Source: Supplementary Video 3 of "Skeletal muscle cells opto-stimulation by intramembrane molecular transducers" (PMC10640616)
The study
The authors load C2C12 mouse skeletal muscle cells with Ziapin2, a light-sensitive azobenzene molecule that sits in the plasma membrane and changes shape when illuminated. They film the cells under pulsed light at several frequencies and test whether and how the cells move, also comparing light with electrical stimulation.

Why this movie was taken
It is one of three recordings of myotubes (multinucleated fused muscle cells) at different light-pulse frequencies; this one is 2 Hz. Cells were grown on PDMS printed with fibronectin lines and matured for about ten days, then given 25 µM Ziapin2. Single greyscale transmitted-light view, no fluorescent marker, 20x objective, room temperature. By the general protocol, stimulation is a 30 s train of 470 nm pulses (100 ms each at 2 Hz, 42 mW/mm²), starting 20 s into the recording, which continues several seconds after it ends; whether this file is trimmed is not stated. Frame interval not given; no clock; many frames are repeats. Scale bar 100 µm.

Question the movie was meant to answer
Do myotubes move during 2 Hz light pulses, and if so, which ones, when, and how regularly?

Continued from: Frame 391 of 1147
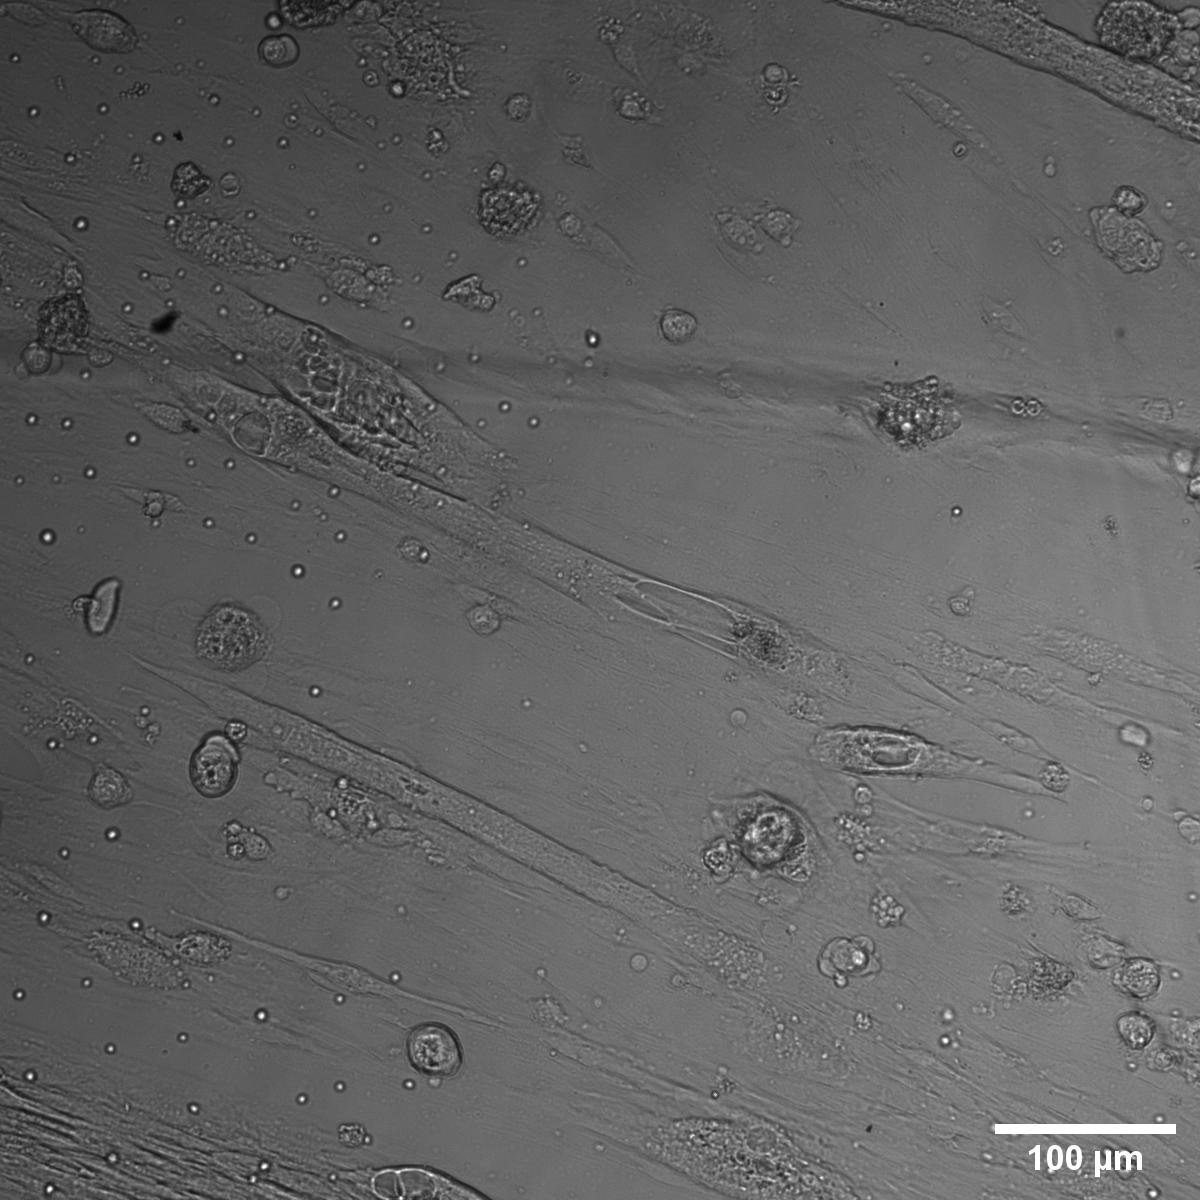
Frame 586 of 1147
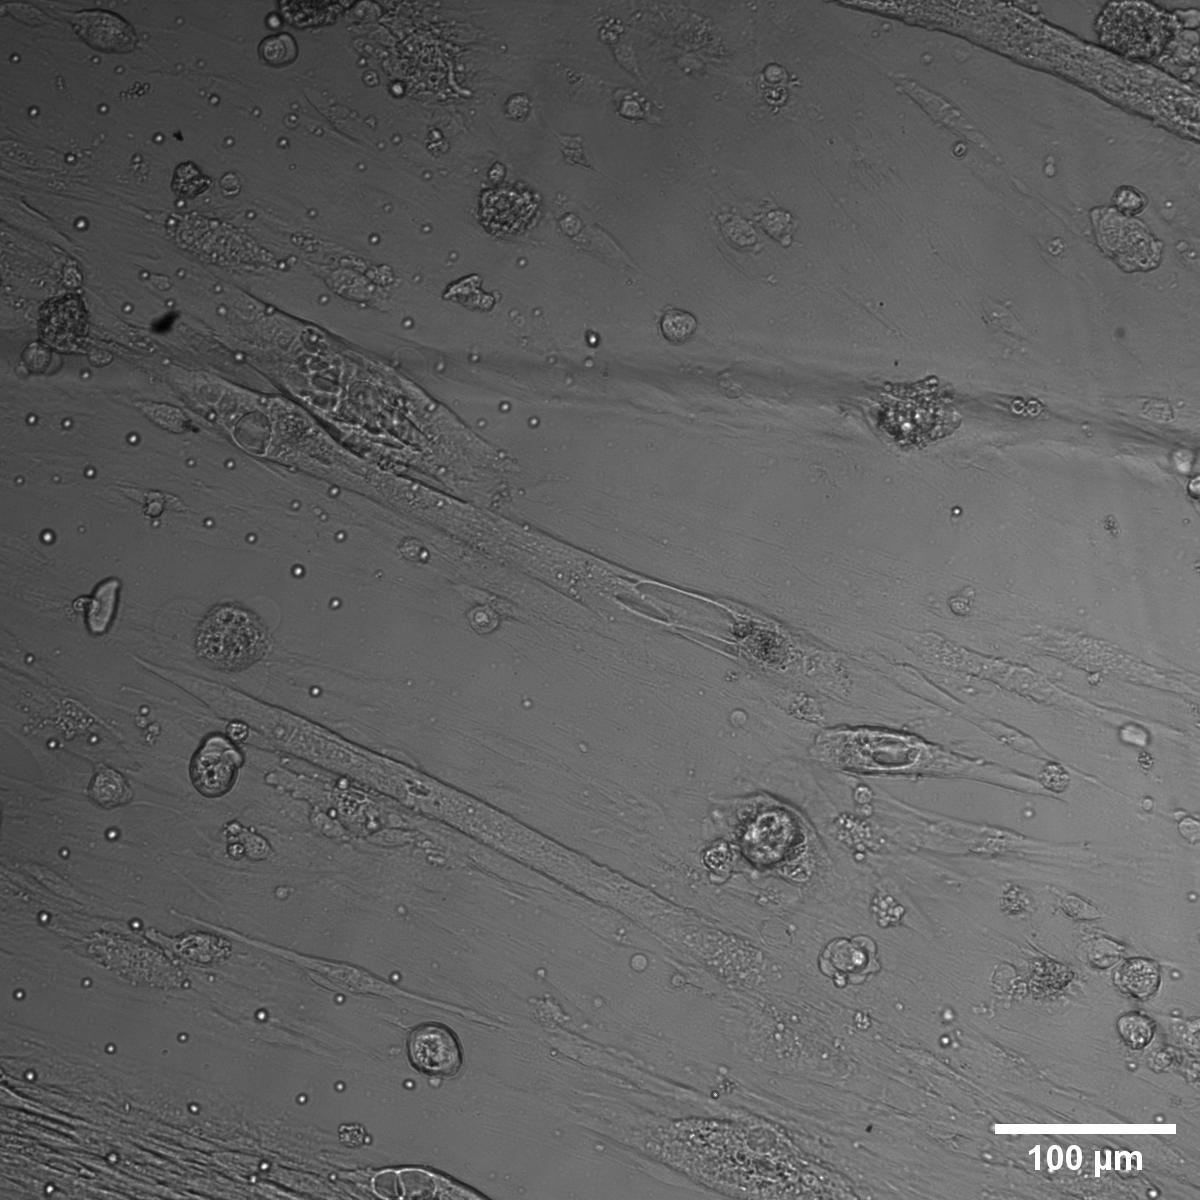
The contractile cells are being paced, but each follows the light differently. Since the first pulse the lower central myotube has twitched once per pulse, about every 9.5 frames, which is 0.5 s at the stated 2 Hz. The broad vacuolated cell twitches only on every second pulse, and the upper myotube is tugged sideways in step with it. Thin cells at the field edge, beyond the spindle-shaped cell, first move on about two of every three pulses, then on every pulse from about frame 540.

The skipping has a plausible cause. The broad cell starts about 0.1 s later than the lower myotube and is near its peak when the next pulse arrives, so it is probably still refractory, because its membrane or its calcium release has not recovered. Relaxation is also incomplete: between twitches the lower myotube's near half now stays about 2 µm toward its middle, up from about 1 µm early in the train, and the broad cell shows the same build-up. Slow calcium clearance or viscous recoil could do this. Frame 586 falls during a lower-myotube twitch. The rounded cell beside that myotube now shows a distinct side lobe and is rocked by the twitches; the thick corner myotube does not twitch.

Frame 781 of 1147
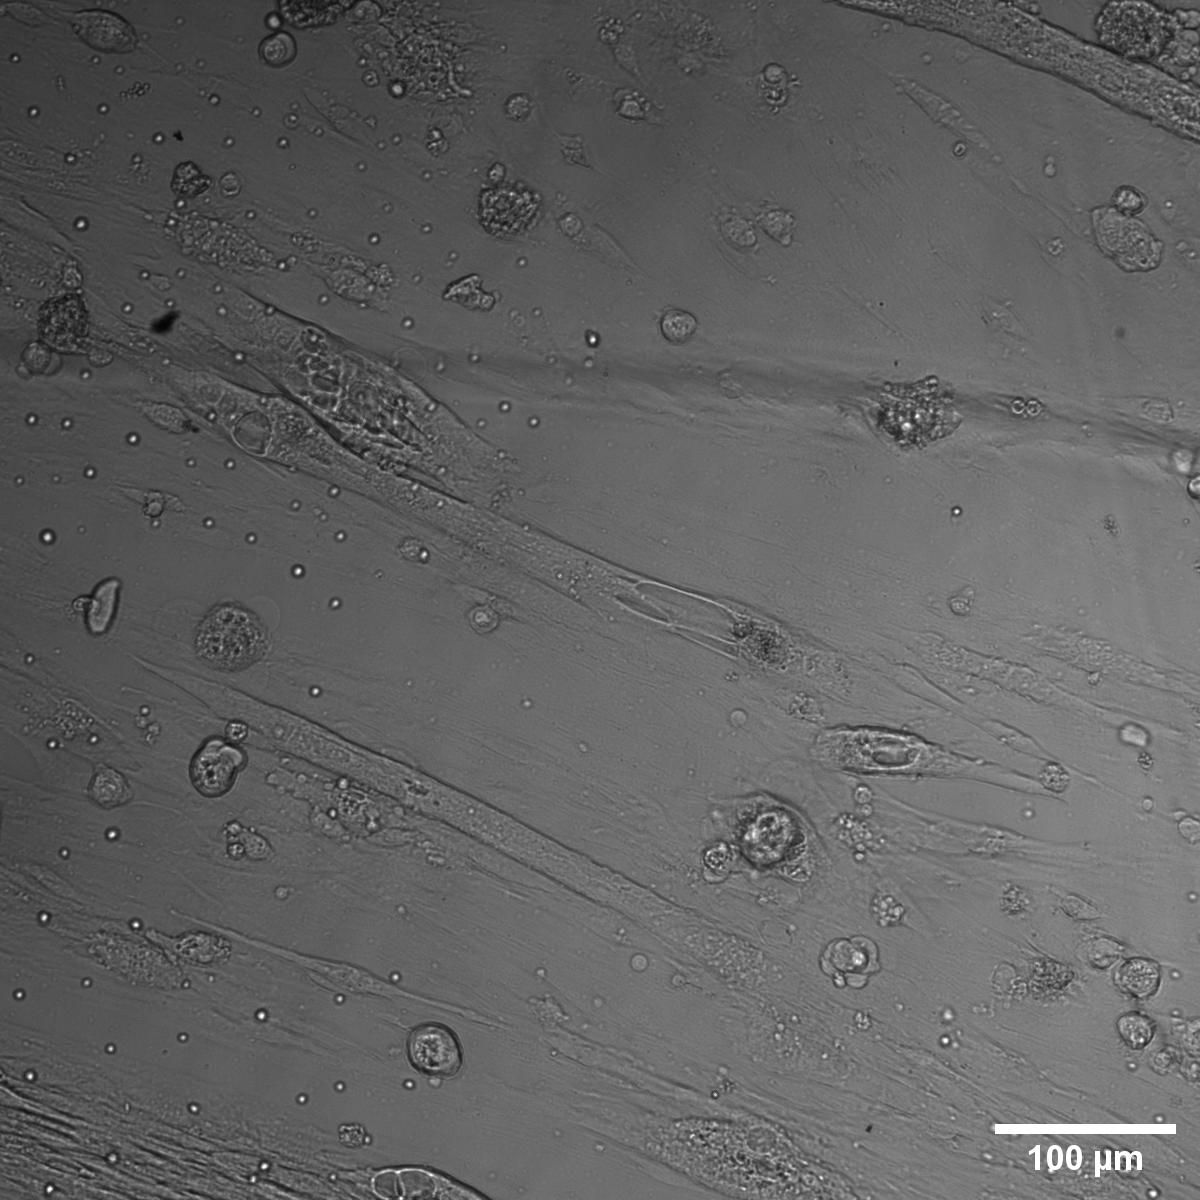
The pacing continues without a slip. The lower central myotube still answers every pulse and the broad vacuolated cell every second one, always the same alternate pulses. The thin cells at the field edge keep to one movement per pulse. A skipped pulse leaves the upper myotube with no visible tug, so the broad cell's response is closer to all-or-none than to strong and weak twitches, as if excitation or calcium release fails outright on those pulses. Frame 781 catches the lower myotube in mid-twitch, its near half about 3.7 µm in from rest, and the broad cell between twitches.

Twitches do not fuse, but neither cell returns to rest. The lower myotube's between-twitch offset has levelled off at about 2.3 µm, with peaks near 4.8 µm, so it has reached a balance of partial tone and twitching. Calcium remaining between pulses or slow elastic recoil would both fit. The thick corner myotube shows no twitch, only its slow creep.

The rounded cell beside the lower myotube has a larger lobe facing that myotube, with a notch below. It has grown slowly, independent of the twitch rhythm, which fits continued blebbing in a poorly attached cell.

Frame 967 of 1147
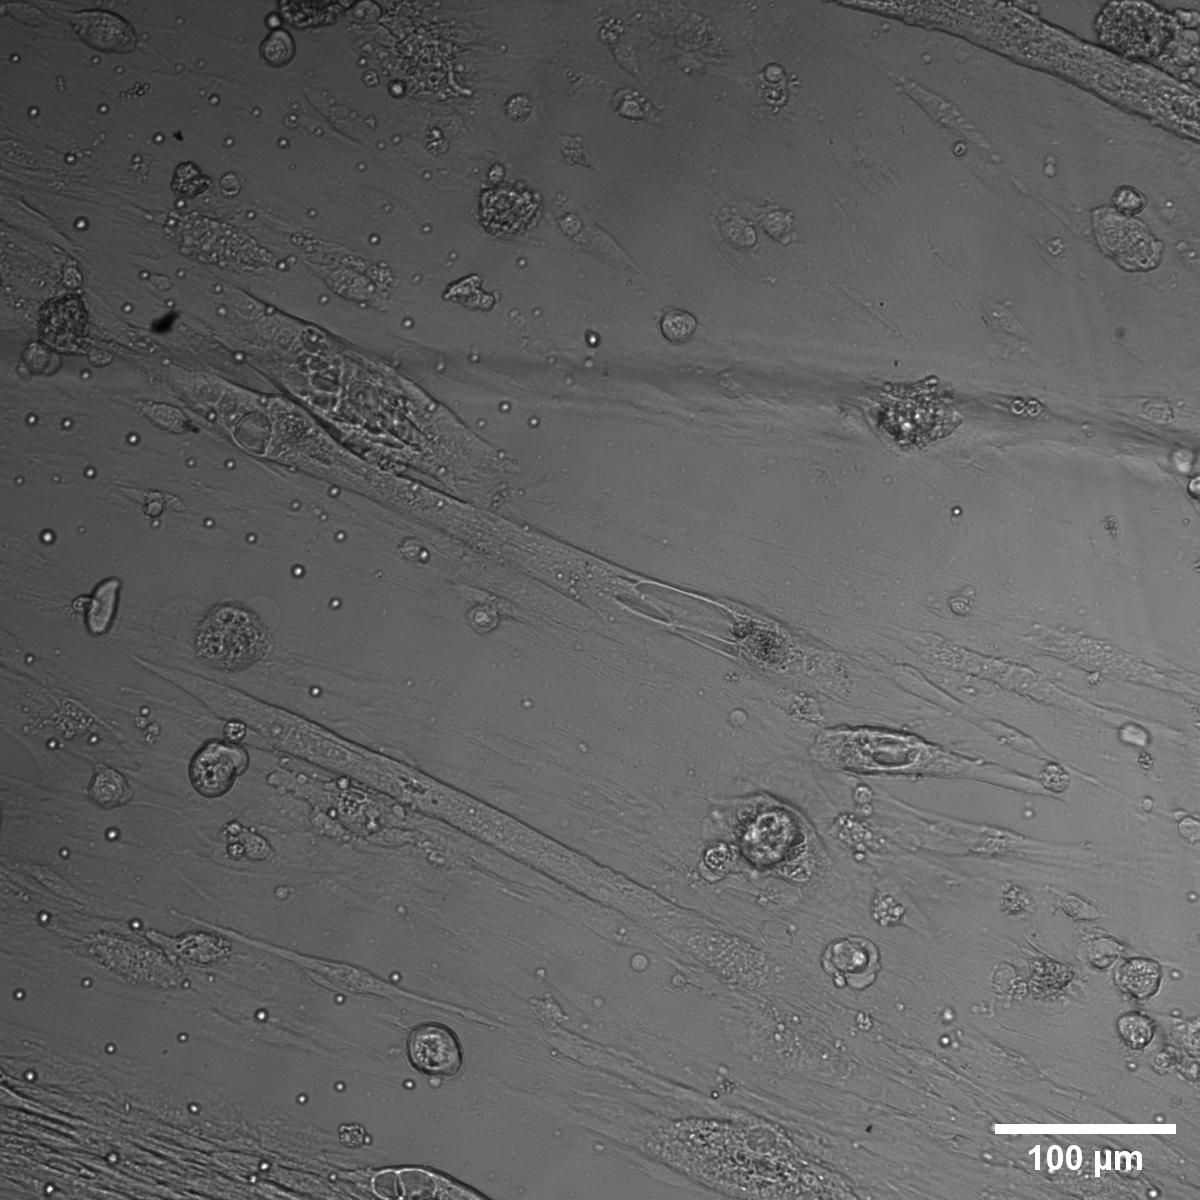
The myotubes have stopped twitching because the light has stopped. The last pulse appears at about frame 941; the lower central myotube answers it, and its movement then dies away. Over the train it gave one twitch for each of 60 pulses, and the broad vacuolated cell gave 30, skipping the last pulse as it had every other even-numbered one. No twitch follows, so the rhythm was driven from outside and left no self-sustained beating.

Relaxation has two parts. Within about half a second of its last twitch the lower myotube's near half falls from more than 4 µm to about 2.3 µm from rest, and by frame 967 it is at about 1.4 µm. The broad cell's two ends remain about 2.3 and 1.5 µm closed in. The quick part fits calcium removal and cross-bridge release. The slow part could be residual calcium, or lasting rearrangement of the cell and its adhesions. The thick corner myotube has never twitched but has crept further along its axis.

The rounded cell beside the lower myotube carries a broader, smoother lobe, and lobes in the cluster beyond that myotube's far end have enlarged. Such change, gradual and not in step with the pulses, is blebbing and not sarcomere-driven movement.

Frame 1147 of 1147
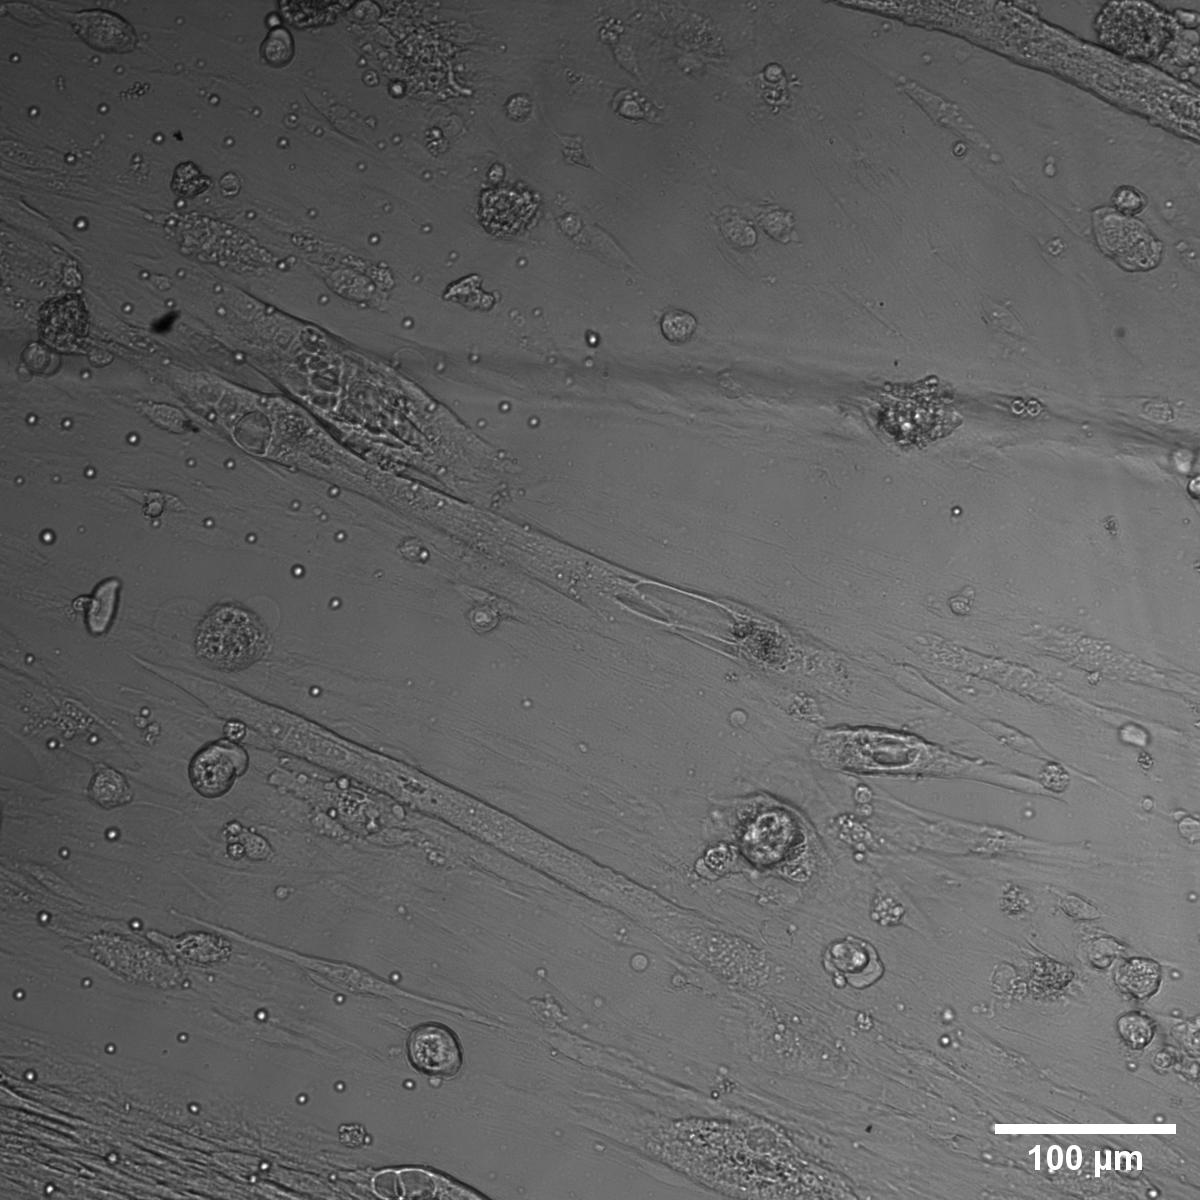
The contracted cells are still relaxing slowly, and none twitches again. The lower central myotube's near half eases from about 1.4 to 1.1 µm from its resting position, and the broad vacuolated cell's ends from about 2.3 and 1.5 µm to 1.8 and 0.9 µm. By the end the broad cell's body is still about 2 to 3% shorter than before the light, so the train has left a small, decaying shortening and not a full return to rest. Lingering calcium, slow cross-bridge detachment or plastic change at adhesions could each explain it. There is no gross damage: vacuoles, far-end strands and attachments persist. The thick corner myotube has crept about 2.5 µm along its axis over the whole recording, at a fairly steady pace that began before the light, so it is not a light response.

The rounded cells are still remodelling. In the cluster beyond the lower myotube's far end, one lobe has become a broad, smooth bulge on the side away from that myotube, and the small cell beside the large granular one has a fuller lobe. This is probably continued blebbing in stressed or dying cells. It predates the pulses, so they did not start it, though they might have influenced it.

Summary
C2C12 myotubes at rest become paced twitching muscle when the light train starts, and stop when it ends. They show no spontaneous twitch for about 380 frames. Sixty light pulses then leak faintly into the image, from about frame 383 to frame 941, matching 30 s at 2 Hz and a start near 20 s. The lower central myotube twitches on all 60 pulses, its halves sliding up to about 5 and 2 µm toward each other. The broad vacuolated cell beside the upper myotube twitches on 30, strictly every second pulse, and tugs the upper myotube about 1 µm sideways. Thin cells at the field edge move on about two of three pulses until about frame 540, then on every pulse. Relaxation between pulses is incomplete, and a small, slowly decaying shortening remains at frame 1147. The thick corner myotube never twitches and only creeps slowly along its axis. Rounded, probably dying cells bleb from before the light onward.

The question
Yes, some muscle cells move, and the movement starts and stops with the light. Two central units clearly contract: the lower myotube at 2 Hz and the broad cell at 1 Hz, both regular with no slip. The upper myotube is probably pulled passively. The corner myotube does not respond. The lower myotube starts about 0.1 to 0.2 s after a pulse appears, the broad cell about 0.1 s later. Timing ties the twitches to light, but without an unloaded, illuminated control the movie cannot show that Ziapin2 is required. In mouse heart cells, the same kind of light changed voltage only with Ziapin2, and stretch-activated channels were needed for most light-evoked action potentials (PMC11600573).

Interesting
First, cells under the same light follow it 1:1, 2:1 or about 3:2. The broad cell is near peak contraction when the skipped pulse arrives, so refractoriness is likely. It could lie in the membrane, since unconditioned C2C12 myotubes can rest at only −21 to −39 mV (PMC4650824), or in calcium release, whose refractoriness has been linked to alternating responses in heart-cell models (PMC3563653). In the companion 1 Hz recording, of another field, almost no area alternates. The patterns are clear; the cause is a guess. Voltage and calcium imaging while stepping the pulse rate would separate the two sites.

Second, the offset between twitches builds up and then levels off, and the broad cell ends about 2 to 3% short. Residual calcium, slow cross-bridges or adhesion remodelling could do this. I am confident of the offset but not its cause; calcium imaging, a longer recovery and a myosin inhibitor added afterwards would help.

Third, the rounded cells' blebbing begins well before the first pulse, so the pulses did not start it. Loading, handling or cell death are candidates; unloaded cells with Annexin V and an actin reporter would test them.

